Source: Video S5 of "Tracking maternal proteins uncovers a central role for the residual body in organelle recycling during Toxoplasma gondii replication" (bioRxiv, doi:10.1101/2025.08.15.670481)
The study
T. gondii tachyzoites replicate inside a vacuole in a host cell by building two daughters within each mother. The authors use two HaloTag dyes in sequence to tell proteins already present in the mother parasite from proteins made later, and test the role of the motor protein Myosin F (MyoF).

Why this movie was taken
It is the auxin-treated member of a set with an untreated control and an auxin-washout movie. Parasites are MyoF-mAID MIC2-Halo, given auxin to deplete MyoF from 4 h before labelling, growing in human foreskin fibroblasts. MIC2 is a protein of the micronemes (secretory organelles). Magenta: maternal MIC2, labelled with JF646 before invasion. Green: newly made MIC2, labelled with JF549 kept in the medium during filming. Overlap looks white. One merged panel, live widefield imaging, single optical plane. The printed clock runs from 0 to 16 h over 33 frames, about 30 min apart (methods: every 15–30 min for 12 h). Scale bar probably 1 µm, as in the matching figure.

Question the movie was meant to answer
Where are maternal and new MIC2 found over time as parasites replicate without MyoF?

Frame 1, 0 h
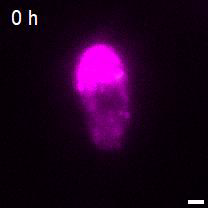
A single *Toxoplasma* tachyzoite, not yet divided, holds most of its maternal MIC2 at one end, presumably the apical end. MIC2 is a transmembrane adhesin that micronemes store beneath the apical tip and release for gliding and invasion. Inside the host cell, the parasite builds two daughters within itself, each with its own apical complex and secretory organelles. In other work, micronemes are both made afresh and recycled from the mother, and MyoF moves vesicles and organelles along actin filaments. With MyoF depleted, this movie asks whether old micronemes still reach the daughters and whether new MIC2 reaches its proper place.

The cell is about 6.5 µm long if the bar is 1 µm, the size of one tachyzoite. Its maternal MIC2 forms a dense apical cap, too bright to resolve single micronemes. So at least 4 h of auxin has not dispersed the existing store, perhaps because micronemes already in place are held there without MyoF. Weaker signal fills the rest of the body, perhaps MIC2 in other compartments plus out-of-focus light; a dimmer patch behind the cap is probably the nucleus, and a small spot along the side may be a stray microneme cluster. New MIC2 is not yet detectable, and neither marker shows daughters.

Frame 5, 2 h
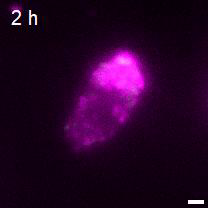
The parasite has begun making detectable new MIC2 while still holding most of its maternal store in the apical cap. New MIC2 first showed at about half an hour, spread through the cap, and by 1–1.5 h was strongest close to the tip; it has not risen further since. Small spots of it also lay in the basal half, alongside maternal MIC2. Dye bleed-through is an unlikely cause, because the cap was brightest at the start without any such signal. Probably some new protein has passed through the Golgi, which usually sits just ahead of the nucleus, and reached the maternal microneme region despite MyoF depletion. Such early appearance could also include older MIC2 that the first dye missed and the second dye now labels. The short trip may need little motor transport, or some MyoF may remain.

Maternal clusters also lie along the sides and toward the basal end. Their positions change between time points, so they may be mobile, but no steady outflow from the cap is evident. The cap is dimmer and more granular, which bleaching or focus could explain as well as loss of MIC2. The parasite has turned and looks slightly larger, but shows no daughters.

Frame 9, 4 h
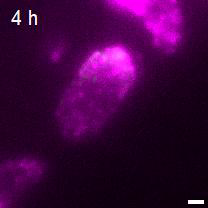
The parasite holds a modest amount of new MIC2 in its apical region without building it up, while its maternal store no longer fills one compact cap. Overlap persists near the tip and now also marks a paler flank of the cap. Small spots just behind that flank have relatively more new than maternal MIC2, and could be protein leaving the Golgi or freshly made micronemes, though they are faint. Total new MIC2 fluctuates but is no higher than at 2 h, so new protein stays in the old microneme region with MyoF depleted, but further entry cannot be read from its amount.

Maternal MIC2 now forms a dense lobe at the tip and a looser, granular one along the flank. The densest part of the cap had shrunk sharply by about 2.5 h and then fluctuated, so rotation or focus may contribute, alongside microneme redistribution. Maternal signal along the sides and basal end shows no steady build-up.

The parasite is no longer than before and shows no clear daughters; the two lobes alone are not evidence of budding. Bright neighbouring parasites add haze, which makes total MIC2 hard to compare.

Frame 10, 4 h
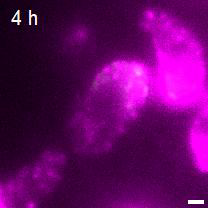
The parasite now shows new MIC2 at several separate sites within its maternal store. Overlap forms distinct spots near the tip, along the outer edge of the dense lobe and at that lobe's rear end. The opposite flank stays pale, with relatively more new protein at its edge. The strongest spot is only slightly brighter than half an hour earlier and no brighter than at 2 h, so this is better evidence for where new MIC2 resides despite MyoF depletion than for a fresh delivery. The bright neighbour has a similar overlap spot inside its own maternal mass, so this is probably not peculiar to one cell.

Maternal MIC2 now arches around the apical end and reaches about midway down one side, around a darker interior that is probably the nucleus. Micronemes may be spreading along the cortex, but the parasite and its neighbours have also shifted and turned, so a different optical section could expose the same arrangement. Basal maternal signal remains weak and granular, without clear build-up. The parasite is about the same length and shows no recognisable daughters.

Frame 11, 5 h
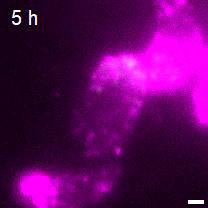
The parasite keeps maternal and new MIC2 together around its apical end, and a few compact maternal spots stand out at its basal end. Maternal signal forms a broad arch with an arm down each side. Overlap persists near the tip, spreads through the arm facing the bright neighbour and marks the end of the opposite arm. New protein therefore sits in the old microneme region on both sides, in about the same amount as before, although haze from the touching neighbour makes the brighter arm hard to judge.

The clearest basal spot sits at the parasite's edge and could be a stray microneme cluster that is no longer held apically without MyoF. A similar spot lay in the basal half within the first hour, so such clusters need not have arisen late. A neighbour also has a maternal spot far from its dense cap. Focus has probably changed as the parasites shifted, so earlier diffuse signal may simply have sharpened; one spot does not show transport from the cap. The two arms could suggest paired daughters, but the parasite is about the same length and no separate daughter caps are recognisable.

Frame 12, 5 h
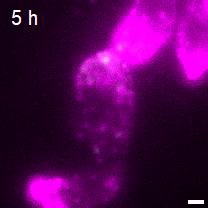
The parasite again shows new MIC2 well away from its apical end: two small spots in its basal half carry both labels, as single spots there did in the first two hours. They could be micronemes that have mixed old and new protein but are not held apically without MyoF, or new MIC2 still in Golgi-derived or endosome-like carriers. Their earlier presence means they are not a late result of dividing without MyoF. Because the parasite and its neighbours have shifted, I cannot tell whether the basal maternal spot of half an hour ago gained new protein or left the focal plane.

Most detectable new MIC2 remains apical, with a strong overlap spot near the tip and fainter ones scattered through a granular, paler cap. New protein is therefore held mainly in the old microneme region, with some elsewhere. The bright neighbour has changed position, so reduced haze may explain part of the cap's dimming and make new protein easier to see. The parasite keeps about the same length, with no recognisable daughter caps.

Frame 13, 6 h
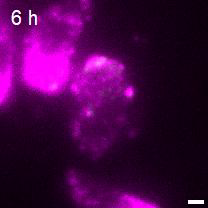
The whole group of parasites appears to have rolled over, probably with the host cell or vacuole. The bright neighbour now lies on the opposite flank, and the parasite beyond the basal end has its cap reversed too, while this parasite's apical end still points the same way. We are therefore probably seeing a different side of the same cell, so spot-by-spot comparison with the last note is unsafe.

The parasite still keeps most detectable new MIC2 apically: overlap concentrates just beneath the tip, with paler patches along one shoulder. Two compact, almost purely maternal clusters sit at opposite edges behind the cap, one strikingly bright, and probably represent micronemes held at the cortex away from the tip. They may have been there earlier, out of focus. A mid-body spot carries both labels, but the two basal mixed spots are no longer evident. The paired edge clusters are not convincing daughter caps, and the parasite's length is unchanged.

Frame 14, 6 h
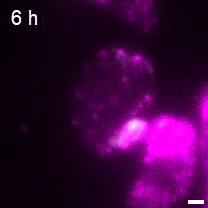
The parasites have turned again as a group, this time by about half a turn: the bright neighbour, the parasite beyond and this parasite's dense pole have all moved to opposite sides. The apical end has therefore probably been carried around; this is not MIC2 crossing the cell.

If so, the parasite still stores most MIC2 of both ages apically, in a compact, off-centre mass against the neighbour. Overlap there is stronger than before, consistent with more new MIC2 joining the maternal store without MyoF, although focus and the neighbour's haze may add brightness.

The opposite, presumably basal, edge now bears several compact maternal clusters, with traces of new MIC2 beside them. These support some micronemes lying far from the apex, but may have been out of focus before. The brightest edge cluster of the last note is no longer evident, so it was probably not a daughter cap. The parasite looks broader, but shows no recognisable daughters.

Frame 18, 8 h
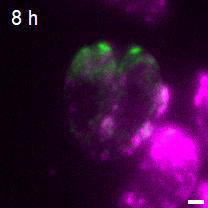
The parasite has built two daughters, and each is stocking its apex with new MIC2 while most maternal MIC2 stays behind. Two mixed spots first appeared side by side, then became almost purely new protein as a cleft deepened between two rounded apical ends. New MIC2 in focus roughly tripled over these two hours, after hours without a rise, as expected if micronemes are made afresh late in daughter assembly, as other work found [PMC6744512]. Delivery of new MIC2 to the daughter apices therefore still works despite MyoF depletion.

The bright maternal mass never reached these tips. Its bulk slid along one daughter's flank toward the apical end, from about 4.6 to 3.5 µm behind that tip, then broke into separate clumps; another cluster lies between the daughters toward their bases. It probably lies in leftover mother cytoplasm outside the daughters, though one optical plane cannot prove that. It also holds new MIC2, so retention seems to depend on location more than protein age. Weak maternal grains behind the tips could be a minor share inside.

The edge I called basal now bears daughter apices, and budding had probably begun by the last note. Either the maternal mass was displaced from the mother's apex, or the daughters grew reversed. In other work MyoF loss lets daughters grow in opposite directions instead of toward the mother's apex [PMC5477499], so misorientation is plausible.

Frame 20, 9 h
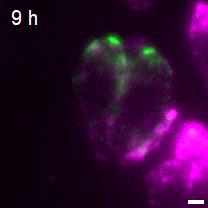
As the daughters mature, the old maternal MIC2 is moving toward their bases, away from the new apices. The separate clumps along one daughter's flank became a continuous band, whose leading end slid about 1 µm farther from that daughter's tip and whose rear now curves around its base. A gap from the bright neighbour shows that the band belongs to this pair. In other work, emerging daughters take over the mother's membrane and push leftover cytoplasm basally into a residual body. The band is probably being swept along with that cytoplasm, though slight rotation could contribute. Its basal part still carries new MIC2 too.

Both apical tips keep compact, nearly pure new MIC2, so the daughters still hold what they received despite MyoF depletion. More diffuse mixed signal runs along the boundary between them, and a mixed patch sits on one daughter's shoulder. Some maternal protein may therefore have entered that daughter, or may lie in mother cytoplasm around it. The earlier cluster between the daughters has faded, perhaps by moving basally or leaving focus.

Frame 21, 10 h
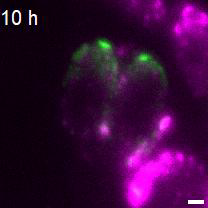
The daughters keep their apices stocked with new MIC2 as a clearer cleft opens between them, while the old maternal MIC2 stays behind. Their tips have moved from about 2.2 to 2.6 µm apart, through growth or tilt, and the tips are no brighter than half an hour ago, so delivery is not visibly increasing. Behind each bright tip, new MIC2 now lines the sides as a thin crescent, probably micronemes spreading along the cortex or MIC2 still in transit. The shoulder patch that looked mixed is now mostly new, which weakens the idea that maternal protein had entered that daughter.

The maternal band has stopped moving basally: both its ends lie about as far from the nearest tip as before. It has instead thinned in the middle, leaving a compact, mostly maternal clump on the flank and a mixed piece at the base, perhaps as leftover cytoplasm gathers into separate pockets. A mixed cluster is bright again between the daughters toward their bases, so its earlier fading was probably a focus change. The neighbour has turned and now abuts the basal piece, adding haze there.

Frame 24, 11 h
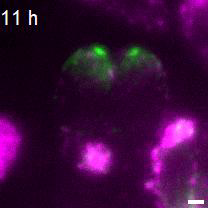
The maternal MIC2 left out of the daughters has probably gathered into a single deposit at their basal end, resembling the residual body, the pocket of leftover cytoplasm that links daughters in other work. Micronemes there are the known result of MyoF loss: in one study they lay in the residual body of 67% of depleted vacuoles and 5% of controls, with apical micronemes still in place [PMC7880465]. The flank clump faded first, while the basal piece persisted as a short bar; a compact mass about 2 µm across now sits roughly 6.5 µm behind the tips. It is mainly maternal but carries some new MIC2, so this leftover material is not purely old. Because the parasites shifted and another bright one appeared nearby, I infer that the mass came from the bar; the cluster between the daughters is also gone, and may have joined it or left focus.

New MIC2 still marks both tips and now fills broader apical caps behind them. Small mixed spots on the cleft side and shoulders suggest that a minor maternal share may have entered the daughters. The tips reached about 2.7 µm apart and are now about 2.3 µm, so the earlier widening was probably partly tilt rather than steady separation.

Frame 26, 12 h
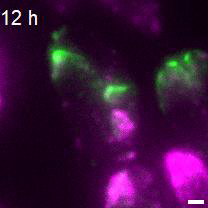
The daughters have swung apart within about half an hour and keep new MIC2 at their apices, while the old maternal deposit remains outside those caps. If I am following the same pair, their tips went from about 2.2 to 4 µm apart and one now lies well behind the other. So abrupt a change suggests the pair turned or splayed, more than growth. A small new-MIC2 spot has also appeared about 1 µm beyond one cap; it could be a further apex coming into focus.

The deposit was still compact and about 6.5 µm behind the tips midway through the interval. A similar granular mass, fringed with new MIC2, now sits only about 2 µm behind one cap. Tilt could superimpose residual cytoplasm on that daughter; entry into it is possible but not shown. Another maternal mass farther back is probably a neighbour's, though the regrouping makes its identity uncertain too.

A second pair coming into view has new MIC2 at two tips and a bright, almost purely maternal mass about 7 µm behind. If that mass is theirs, this separation without MyoF is not peculiar to one vacuole.

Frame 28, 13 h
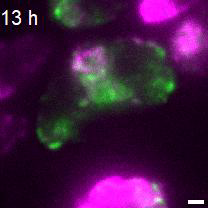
The parasites now bear compact caps of new MIC2 at opposite ends, about 8 µm apart, while maternal MIC2 stays near the middle, 5–6 µm behind them. Half an hour ago these far tips, one at one end and two at the other, flanked two bright new-MIC2 stores about 1.9 µm apart that looked like the first daughters' apices. The pattern suggests a second budding round, with some daughters facing opposite ways. Other work reports such up-and-down daughters after MyoF depletion [PMC5477499]. Tilt bringing neighbouring parasites into focus remains possible, because the group has also turned by about a quarter. The two close tips at one end are now about 2.3 µm apart rather than 1 µm.

The maternal deposit is a ring about 2 µm wide with more new MIC2 mixed in, as expected if it lies in residual cytoplasm. Beside it, the two bright new-MIC2 stores have become a broad, diffuse patch. That could be the earlier apices seen obliquely, or, if a second round is under way, their store being left behind too. New MIC2 is thus not exclusively apical, but caps still form despite MyoF depletion.

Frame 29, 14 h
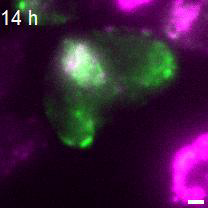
The parasites now hold their maternal MIC2 and much new MIC2 in one central mass, with almost purely new MIC2 in the caps at their far ends. The maternal ring and broad new-MIC2 patch, about 2 µm apart before, have become a single mixed mass roughly 3 µm long. If they truly joined, the first daughters' central new MIC2 is collecting with the old store in residual cytoplasm, as expected if a second budding round repeats the separation. This would fit retention by location rather than protein age. Tilt could instead have stacked two separate pools, since the caps have swung from 8 to about 6.5 µm apart and the neighbour has shifted too.

Each cap lies about 5 µm from the mass, so the parasites form a V that probably meets at their basal ends. One end keeps two apical spots about 1.2 µm apart, possibly paired daughters; the other is now a broad cap with one dominant tip. Apical placement of new MIC2 therefore persists despite MyoF depletion, but a completed second division is not shown.

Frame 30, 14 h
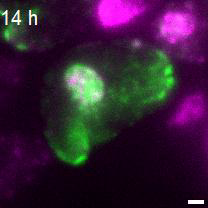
The parasites still hold maternal MIC2 and much new MIC2 in one central deposit while new MIC2 marks both far apices. The caps have swung from about 6.5 to 7.5 µm apart, yet the deposit has not split back into two pools. It is now a compact oval about 2.5 µm long, with maternal clumps embedded in and rimmed by new MIC2. Persistence through this tilt favours real joining over superposition, probably within one pocket of residual cytoplasm, although sharper focus may account for its clearer edge.

At the tips, new MIC2 lines the cortex as crescents, nearly free of maternal signal, so apical placement continues despite MyoF depletion. The end with two spots now has a continuous crescent, while the other shows two spots about 0.7 µm apart. Spot number therefore changes with orientation and is weak evidence for a second budding round. Fainter new MIC2 extends behind both caps, perhaps in transit, and a small mixed spot at one parasite's side may be a stray cluster or a neighbour's.

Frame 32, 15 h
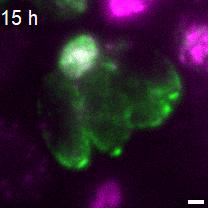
The parasites now look like a small rosette from a second round of division, with new MIC2 at each apex and the old store outside them. A cleft has opened at one end of the V, where two close spots have become separate apices, going from about 0.9 to 2.2 µm apart in the last half hour. With the two spots at the other end, that makes four tips, each about 6.4 µm from the shared deposit, roughly one tachyzoite length. This strengthens the case for a second budding round, although the whole group turned and the clefts may simply have come into view. The other two tips share one rounded contour, so their separation is less certain.

The deposit briefly looked lumpy, then compact again, with maternal MIC2 concentrated in a core surrounded by new MIC2. It now lies at the basal convergence, as expected of a residual body. Apices remain almost free of maternal signal, so MyoF depletion seems to spare apical delivery of new MIC2 more than recovery of old. A small, mainly new spot beside the deposit may be stray micronemes.

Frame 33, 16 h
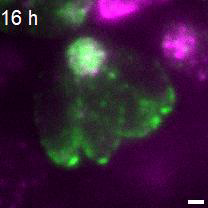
The parasites end the movie with the same arrangement: new MIC2 at four apices, and maternal MIC2 with much new MIC2 in one basal deposit. The group has turned modestly, yet all four tips persist about 5.8–6.6 µm from the deposit, so they are probably real apices. One pair keeps its cleft; the other two, about 0.9 µm apart, still share a contour and could be overlapping parasites or daughters not yet separated.

The deposit is now rounder, and its core shows less maternal signal relative to new. As a whole its balance of old and new has hardly changed since 14 h, and its new MIC2 is at the display limit, so focus or tilt explains the paler core at least as well as continued entry. The deposit therefore persists for two hours without emptying. The small spot beside it persists about 2 µm away and carries both labels, probably stray micronemes.

Overall, apical delivery of new MIC2 continues under MyoF depletion while the visible old store stays outside the daughters. The untreated companion movie differs: its first daughters hold maternal MIC2 at their apices at 7 h, a basal cluster breaks up over the next hours, and no bright deposit remains at 15 h. That supports a role for MyoF in recovering old micronemes, though each movie shows one vacuole and washout evidence is also needed.

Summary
*Toxoplasma* tachyzoites store the adhesin MIC2 in micronemes beneath the apical tip and build two daughters inside each mother, so every round must supply new apices. At 0 h, after MyoF depletion began, a single parasite held nearly all its maternal MIC2 in an apical cap. New MIC2 appeared in that store by about 0.5–1 h and then stayed level until 6 h, while the cap loosened and some clusters lay along the sides and basal end. Between 6 and 8 h new MIC2 roughly tripled as two daughter apices emerged carrying nearly pure new protein, and the old store lay along one daughter's flank. At 9–11 h it shifted basally and probably gathered in leftover cytoplasm resembling a residual body. By 13–14 h new MIC2 marked far apices at opposite ends, while maternal and much new MIC2 sat centrally. By 15–16 h four apices, probably from a second round, carried new MIC2 around one mixed deposit. Rotation, focus changes and neighbours make continuous tracking of individual clusters uncertain.

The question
The movie answers this partly. New MIC2 first mixes with the mother's apical store (1–6 h), then marks daughter apices (8–9 h) and later apices (13 and 16 h). Most visible maternal MIC2 stays outside those apices, on the flank and base at 9 h and in a probable residual body by 13–16 h. New MIC2 also accumulates in that deposit, so the division between old and new is not absolute. Small mixed spots leave minor maternal inheritance possible. In the untreated companion movie, first daughters hold maternal MIC2 at their apices at 7 h and no bright deposit remains at 15 h. In the washout movie a central deposit persists for hours, then shrinks by 12–14 h, with small maternal spots scattered among the parasites, though another compact spot remains. Earlier fixed-cell work also found micronemes in the residual body but normal apical placement after MyoF loss [PMC7880465]. Together these favour a role for MyoF in recovering old MIC2, not in placing new MIC2. One vacuole per movie, one optical plane and no membrane marker limit this.

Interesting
1. The deposit's new-to-maternal ratio rises slowly from 11 h, jumps between 13 and 14 h as the first daughters' central new MIC2 merges with it, then changes little. Material may be left behind by location, not age, with the first daughters' stores abandoned in the second round. Moderately sure; tilt and a clipped display could contribute. Test: add a third, later HaloTag pulse and a daughter-scaffold marker such as IMC1, in 3D.

2. Daughter apices appeared around 7–8 h at the edge I had judged basal, and at 13 h apices faced opposite ways. MyoF-depleted parasites are known to grow daughters in opposite directions [PMC5477499], so misoriented budding may help strand the old store; displacement of that store is the alternative. Low to moderate confidence, because the group had rotated. Test: film IMC1 with markers of the mother's conoid and centrosomes, and score budding angle against maternal MIC2 retention, with and without auxin.

3. Maternal MIC2 formed a ring about 2 µm wide at 13 h, then a compact mass. Micronemes may surround a vacuole or other organelle in residual cytoplasm, perhaps before degradation. Low confidence; this could be an optical section. Test: correlative electron microscopy and a lysosome-like-compartment marker such as CPL.

